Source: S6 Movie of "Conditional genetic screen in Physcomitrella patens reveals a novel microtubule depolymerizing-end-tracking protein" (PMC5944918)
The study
The authors screened UV-mutagenised moss for temperature-sensitive growth mutants, mapped one mutation to a previously uncharacterised gene, CLoG1, and tested where its protein is found in living cells and what it does there.

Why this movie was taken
It is a close-up from the high-resolution confocal imaging of individual cortical microtubules. The cell is a caulonemal cell of a line made in the wild-type background; subapical cells were used for this imaging because their cytosolic CLoG1 signal is lower. Green is CLoG1-mEGFP (C-terminal fusion, driven by a constitutive promoter); red is mCherry-alpha-tubulin, which marks microtubules. Both channels were background-subtracted and contrast-enhanced, and the red was also sharpened and smoothed. Single merged panel; the printed clock runs from 0.0 to 57.2 s over 45 frames, about 1.3 s apart. The printed scale bar is 1 µm (the caption says 5 µm; the label in the frames is used here).

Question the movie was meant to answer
Where is CLoG1 signal found relative to a single microtubule, and how do the microtubule and this signal change over time?

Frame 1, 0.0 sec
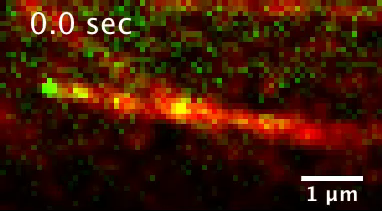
The cortex of this caulonemal cell carries microtubules, hollow polymers of alpha/beta-tubulin lying just beneath the plasma membrane. Their two ends differ. The plus end switches between growth and rapid shrinkage as its stabilising GTP-tubulin cap is gained or lost, while in other plant cells the minus end, once freed, often pauses or shortens slowly. Proteins that gather at an end can promote its growth, drive its loss or simply recognise its structure, so the test is whether CLoG1 prefers an end and whether it stays there as the polymer changes length.

At the start, mCherry-tubulin marks one main filament. It dims beyond about 4.5 µm but seems to continue to the edge of the field, so at least 5.5 µm may be present and its far end cannot be judged. CLoG1-mEGFP is most concentrated at the one tip in view, where tubulin signal is weak, with smaller patches along the lattice. The weak tubulin there could mean a tapered or fraying tip, or slight displacement between channels. CLoG1 comes from a constitutive promoter, so some lattice binding may reflect its abundance. A fainter track meeting the filament is probably a second microtubule. A single frame cannot show the filament's polarity, or whether the CLoG1-marked tip is growing, paused or shrinking.

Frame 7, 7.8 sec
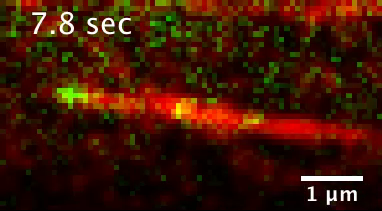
The CLoG1-marked end of the microtubule is slowly losing tubulin, and CLoG1 stays concentrated on it as it retreats. In small steps the CLoG1-mEGFP cap moves inward by about 0.3 µm over 7.8 s by the printed bar, roughly 2.4 µm/min. A CLoG1 patch near mid-filament flickers but stays in about the same place, which leans toward end loss over sliding. It lies where the fainter second microtubule crosses, though, so it may not ride on this polymer alone and sliding is not yet excluded.

In Arabidopsis cells, shrinking plus ends lose about 19 µm/min and minus ends about 1.4 µm/min [PMC5443160], so this pace suggests a freed minus end, though polarity is not marked. CLoG1 could keep up by rebinding to newly exposed tubulin or by moving back along the lattice; intensity alone cannot separate these, nor show whether CLoG1 drives or slows the loss.

In the other direction, mCherry-tubulin runs on to the edge of the field with patchy, fluctuating brightness. The far end is therefore probably at or beyond the edge, and the brighter signal there now is no evidence of plus-end growth.

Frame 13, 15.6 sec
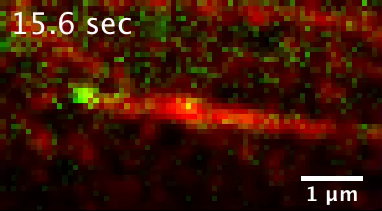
The CLoG1-marked end keeps receding, with CLoG1-mEGFP still confined to the tip. It loses roughly another 0.25 µm in 7.8 s, so the pace is near 2 µm/min, still probably a slowly shortening minus end. The cap creeps inward by about 0.1 µm up to 13 s and takes its largest single step near 14 s, but that step is about the size of the position error, so the loss is compatible with a steady rate. No CLoG1 stays behind where polymer has gone, so the cap needs the microtubule end to persist there. Nor does the cap clearly brighten, so CLoG1 probably comes off as well as rebinding, rather than all being swept up.

Along the lattice, CLoG1 patches dim and reappear, suggesting weaker, shorter-lived binding than at the tip.

In the other direction, tubulin signal drops and returns by more than half a micrometre within 1.3 s, too fast for regrowth, so focus or noise is likelier. The filament still reaches the edge of the field, where a faint CLoG1 signal appears by 15.6 s; whether this marks its far end or a lattice patch cannot be told.

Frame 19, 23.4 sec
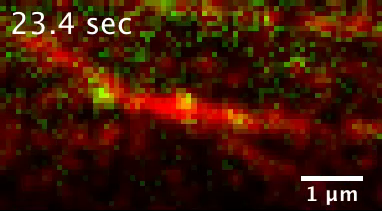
The CLoG1-marked end is still shortening, and CLoG1 travels with it. The CLoG1-mEGFP cap recedes just under 0.3 µm in the interval (roughly 2 µm/min), with no change of pace beyond its position error. The mid-filament CLoG1 patch does not shift with it and, if anything, drifts slightly the other way. That favours tubulin loss over sliding, with the caution that the patch lies where a second microtubule crosses.

The end has now come close to that second microtubule, which meets the main one at a shallow angle. Its arms on both sides tend to brighten together, most clearly at 16.9 and 23.4 s, so this is probably one polymer crossing or briefly bundling with the first and moving in and out of focus. Some tubulin signal now beside the cap may belong to it, making the exact tip harder to place. The cap looks smaller after 22 s, perhaps from CLoG1 unbinding, but focus or noise could explain it. CLoG1 has not visibly spread onto the second microtubule's outer arm, consistent with a preference for the end.

At the edge of the field, a faint CLoG1 spot has persisted with tubulin beside it since about 16 s. It may mark the filament's other end, just entering or leaving view, and it has not moved inward.

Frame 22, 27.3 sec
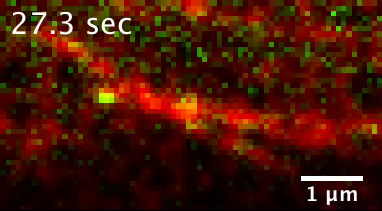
The other end of the filament may now be coming into view: the CLoG1-mEGFP spot at the edge of the field is brighter at 26.0 and 27.3 s, with tubulin running up to it. It has not yet moved inward, so it could be a paused end, an end just outside the field, or a lattice patch.

At the slower end, CLoG1 stays on the tip while the cap moves by less than 0.1 µm, partly sideways to the filament. The earlier pace predicts only about 0.13 µm in 3.9 s, and the cap was dim and close to its neighbour when the interval began, so the shortfall is within the position error and need not be a pause.

By 27.3 s the cap is compact and bright again, so its smaller look after 22 s was not a lasting loss of CLoG1. A dim gap now separates it from the second microtubule's outer arm, supporting its assignment to the main filament's end. CLoG1 on that arm does not rise convincingly above its surroundings.

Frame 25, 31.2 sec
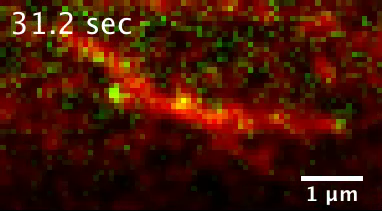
Both ends of this microtubule are now losing tubulin, with CLoG1 at each. The CLoG1-mEGFP spot that had sat at the edge of the field leaves it after 28.6 s and moves inward about 0.5 µm in 2.6 s (roughly 12 µm/min). Tubulin signal clears from the edge at the same time and now stops near the spot, so this is the filament's other end shortening. Because CLoG1 was already at this position before the retreat came into view, it may have been on the end while that end was paused, or the end may have been just outside the field. Loss about six times faster than at the slower end fits a plus end that has lost its GTP-tubulin cap, supporting the other as the minus end.

The slower end retreats too: its bright CLoG1 cap moves about 0.15 µm, in line with its earlier average. The mid-filament patch stays roughly in place between the two approaching ends. Ends that move toward each other mean net loss of polymer, which sliding cannot produce.

CLoG1 on both ends suggests it recognises a shortening-end structure rather than one polarity. Whether it promotes the loss remains open.

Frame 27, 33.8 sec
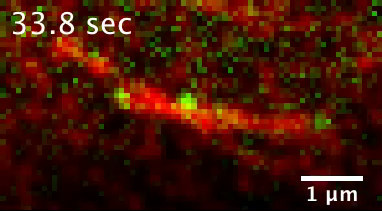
The microtubule keeps losing tubulin from both ends, with CLoG1 tracking each. The faster, probable plus end retreats about 0.3 µm in 2.6 s (7 to 8 µm/min), still without rescue, the switch back to growth. Its faint CLoG1-mEGFP spot moves inward in both frames and sits at or just beyond where strong tubulin signal stops. The slower end recedes about 0.1 µm, close to its usual pace. With the ends converging on a mid-filament patch that barely moves, this is net disassembly, not sliding or treadmilling, which would need growth at one end.

CLoG1 is brighter on the slower end, so its amount does not simply set the rate of loss. A fast-retreating end may give CLoG1 less time to accumulate, or the two ends may differ in structure.

The mid-filament CLoG1 patch brightens at 33.8 s, but one frame is within its earlier flicker.

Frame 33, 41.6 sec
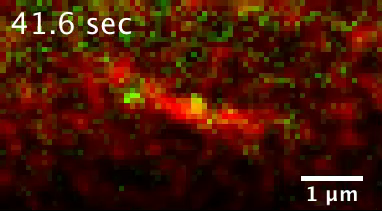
The microtubule is still shortening, but now mostly from the faster, probable plus end. That end's faint CLoG1-mEGFP spot ends about 0.5 µm farther in after 7.8 s (roughly 4 µm/min, about half the earlier pace), with no clear rescue. Tubulin signal near it fades and returns between frames, so single-frame steps are unreliable, and the lower rate may reflect patchy loss or uncertain tracking.

At the slower end, the CLoG1 cap moves about 0.15 µm net, nearly all of it before 36.4 s, and then holds within position error to 41.6 s. The mid-filament patch shifts a similar distance the same way, leaving their spacing near 1 µm. Tubulin loss at this end is therefore unproven here: the filament may have shifted slightly, or CLoG1 may have rebound elsewhere on the lattice. The second microtubule runs close by, which makes so short a hold weak evidence for a true pause.

CLoG1 also appears along the second microtubule's arm, clearest at 36.4 s, strengthening the case for transient lattice binding. That arm's outer tubulin is dim by 41.6 s, through shortening or focus.

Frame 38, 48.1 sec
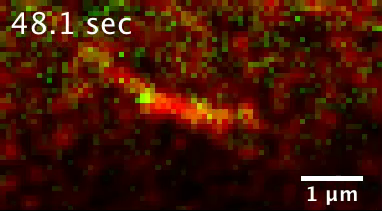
The microtubule is still being dismantled from both ends, with about 1.6 µm left between its CLoG1 marks. The faster, probable plus end lost polymer unevenly: its faint CLoG1-mEGFP spot crept in about 0.2 µm up to 45.5 s (near 3 µm/min), then about 0.5 µm over 2.6 s (about 12 µm/min). Tubulin reach fluctuates there and the spot is barely above background in some frames, so the burst is tentative, but there is no clear rescue.

At the slower end, the CLoG1 cap moved inward about 0.2 µm (near 2 µm/min). The mid-filament patch moved much less, so their spacing fell to about 0.9 µm, supporting renewed end loss over sliding.

The second microtubule's arm is clear again from 44.2 s, but only its inner part: the outermost stretch that was visible until about 40 s does not return. This neighbour has therefore probably shortened too, rather than only leaving focus. It still carries weak CLoG1, on its lattice or near its new end. The cap now lies where this arm meets the filament, so some tubulin there, and perhaps inward, may belong to the neighbour.

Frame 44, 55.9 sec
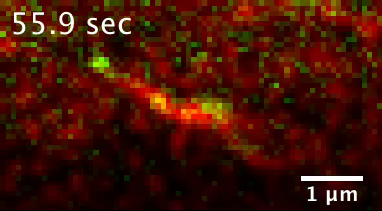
The microtubule is still being dismantled from both ends, leaving about 1 µm between its CLoG1 marks. The probable plus end's CLoG1-mEGFP spot retreats about 0.4 µm in 7.8 s, mostly before 51 s, and then barely moves, without clear rescue; it brightens from 53.3 s. It has closed on the mid-filament patch, so the late slowing and brightening may both come from mixing tip with lattice CLoG1, and the patch no longer serves as a landmark.

The slower end's cap recedes about 0.2 µm (under 2 µm/min), mostly before 54.6 s. Tubulin overlaps it more, probably because it now lies on the second microtubule. A faint track beyond the faster end is probably that neighbour too.

On the neighbour's outer arm, weak CLoG1 gathers from 50.7 s into a compact spot where visible tubulin stops, as expected if CLoG1 marks the end of a second, shortening polymer. The spot itself has moved inward only about 0.1 µm since it formed, too little to prove shortening alone, but the tubulin of this arm stays withdrawn from where it reached before about 40 s.

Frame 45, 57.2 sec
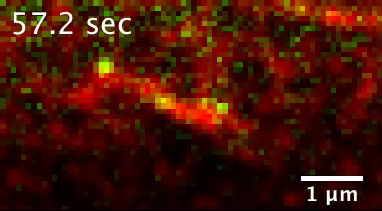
Over this last 1.3 s the microtubule barely changes: about 1 µm remains between its CLoG1 marks, and the movie stops before it disappears. The slower end's CLoG1-mEGFP cap moves inward by less than 0.1 µm. At the faster, probable plus end, CLoG1 splits into two uneven patches without a clear retreat, as expected if tip and lattice signal are mixed there. Tubulin beyond that end probably belongs to the neighbour, so it is not evidence of rescue.

CLoG1 remains a compact spot on the neighbour's outer arm, again shifted slightly inward, which supports end binding on a second polymer. The tubulin newly visible beside it appears in one frame only, so I would not call it growth.

Across the movie, CLoG1 followed both retreating ends while the filament shrank from a length that probably ran past the edge of the field. It stayed on the slower end throughout a nearly steady retreat and on the faster end through fast and slow phases, so its presence does not depend on one rate of loss, and it probably persists by rebinding. Co-movement alone cannot show whether CLoG1 promotes, slows or merely follows tubulin loss; comparing end dynamics with and without CLoG1 would test that.

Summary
Cortical microtubules are tubulin polymers whose two ends gain or lose subunits independently. This one mainly lost them: it shrank from at least 5.5 µm, running to the edge of the field, to about 1 µm between its CLoG1 marks at 57.2 s, without clear rescue. One end already carried a CLoG1-mEGFP cap at 0 s. It retreated about 1.9 µm overall at a nearly steady 1.9 µm/min; apparent pauses are no larger than the position error. This is probably a minus end: Arabidopsis minus ends shrink at about 1.4 µm/min and plus ends at about 19 µm/min [PMC5443160]. A fainter CLoG1 spot held at the edge of the field from about 16 s. After 28.6 s it moved inward with the tubulin edge, averaging about 5 µm/min, fast at first and then slower with a further burst near 46–48 s. This is probably a depolymerising plus end. The two ends approached each other, so subunit loss, not sliding, explains the shortening. A mid-filament CLoG1 patch moved only about 0.3 µm, but it lies where a neighbour crosses. CLoG1 probably persists at the ends by repeated unbinding and rebinding.

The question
CLoG1 is concentrated at the ends of the microtubule, with weaker, flickering signal along its lattice. As the polymer shortens, CLoG1 follows each retreating end: the slower one throughout (0.0, 23.4, 31.2, 48.1 and 57.2 s), and the faster one once it comes into view (29.9, 33.8 and 48.1 s). The movie answers location and change over time clearly for the slower end. It answers only partly for the faster end, which may be outside the field before about 28 s and finally merges with lattice signal and a neighbouring microtubule. Polarity is inferred from speed, growth was never established, and one filament cannot show whether CLoG1 drives, slows or merely follows tubulin loss.

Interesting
1. The slower, probable minus end holds more CLoG1 than the faster end. CLoG1 may bind that end's structure more tightly, or simply have longer to accumulate. The difference is clear, its cause is not. Labelling plus ends with EB1 and measuring CLoG1 turnover by photobleaching would test this.

2. CLoG1 marks ends losing tubulin at rates from about 2 to 12 µm/min, so it seems to recognise a shortening end rather than one speed or polarity. In the paper's movie S8, an end grows without a clear CLoG1 cap and then shrinks at about 5 µm/min with one, which supports this and fits the faster end here being a plus end. Confidence is moderate. Purified CLoG1 on growing, stabilised and shrinking microtubules would test it, and whether CLoG1 alters loss; end rates in the mutant would test its role in cells.

3. The neighbour seems to be shortening too: the outermost part of its arm, visible until about 40 s, does not return, and from 50.7 s a compact CLoG1 spot sits where its tubulin stops. Confidence is moderate because focus varies. Tracking many isolated ends, including growing ones, at lower CLoG1 expression would show how general this is.

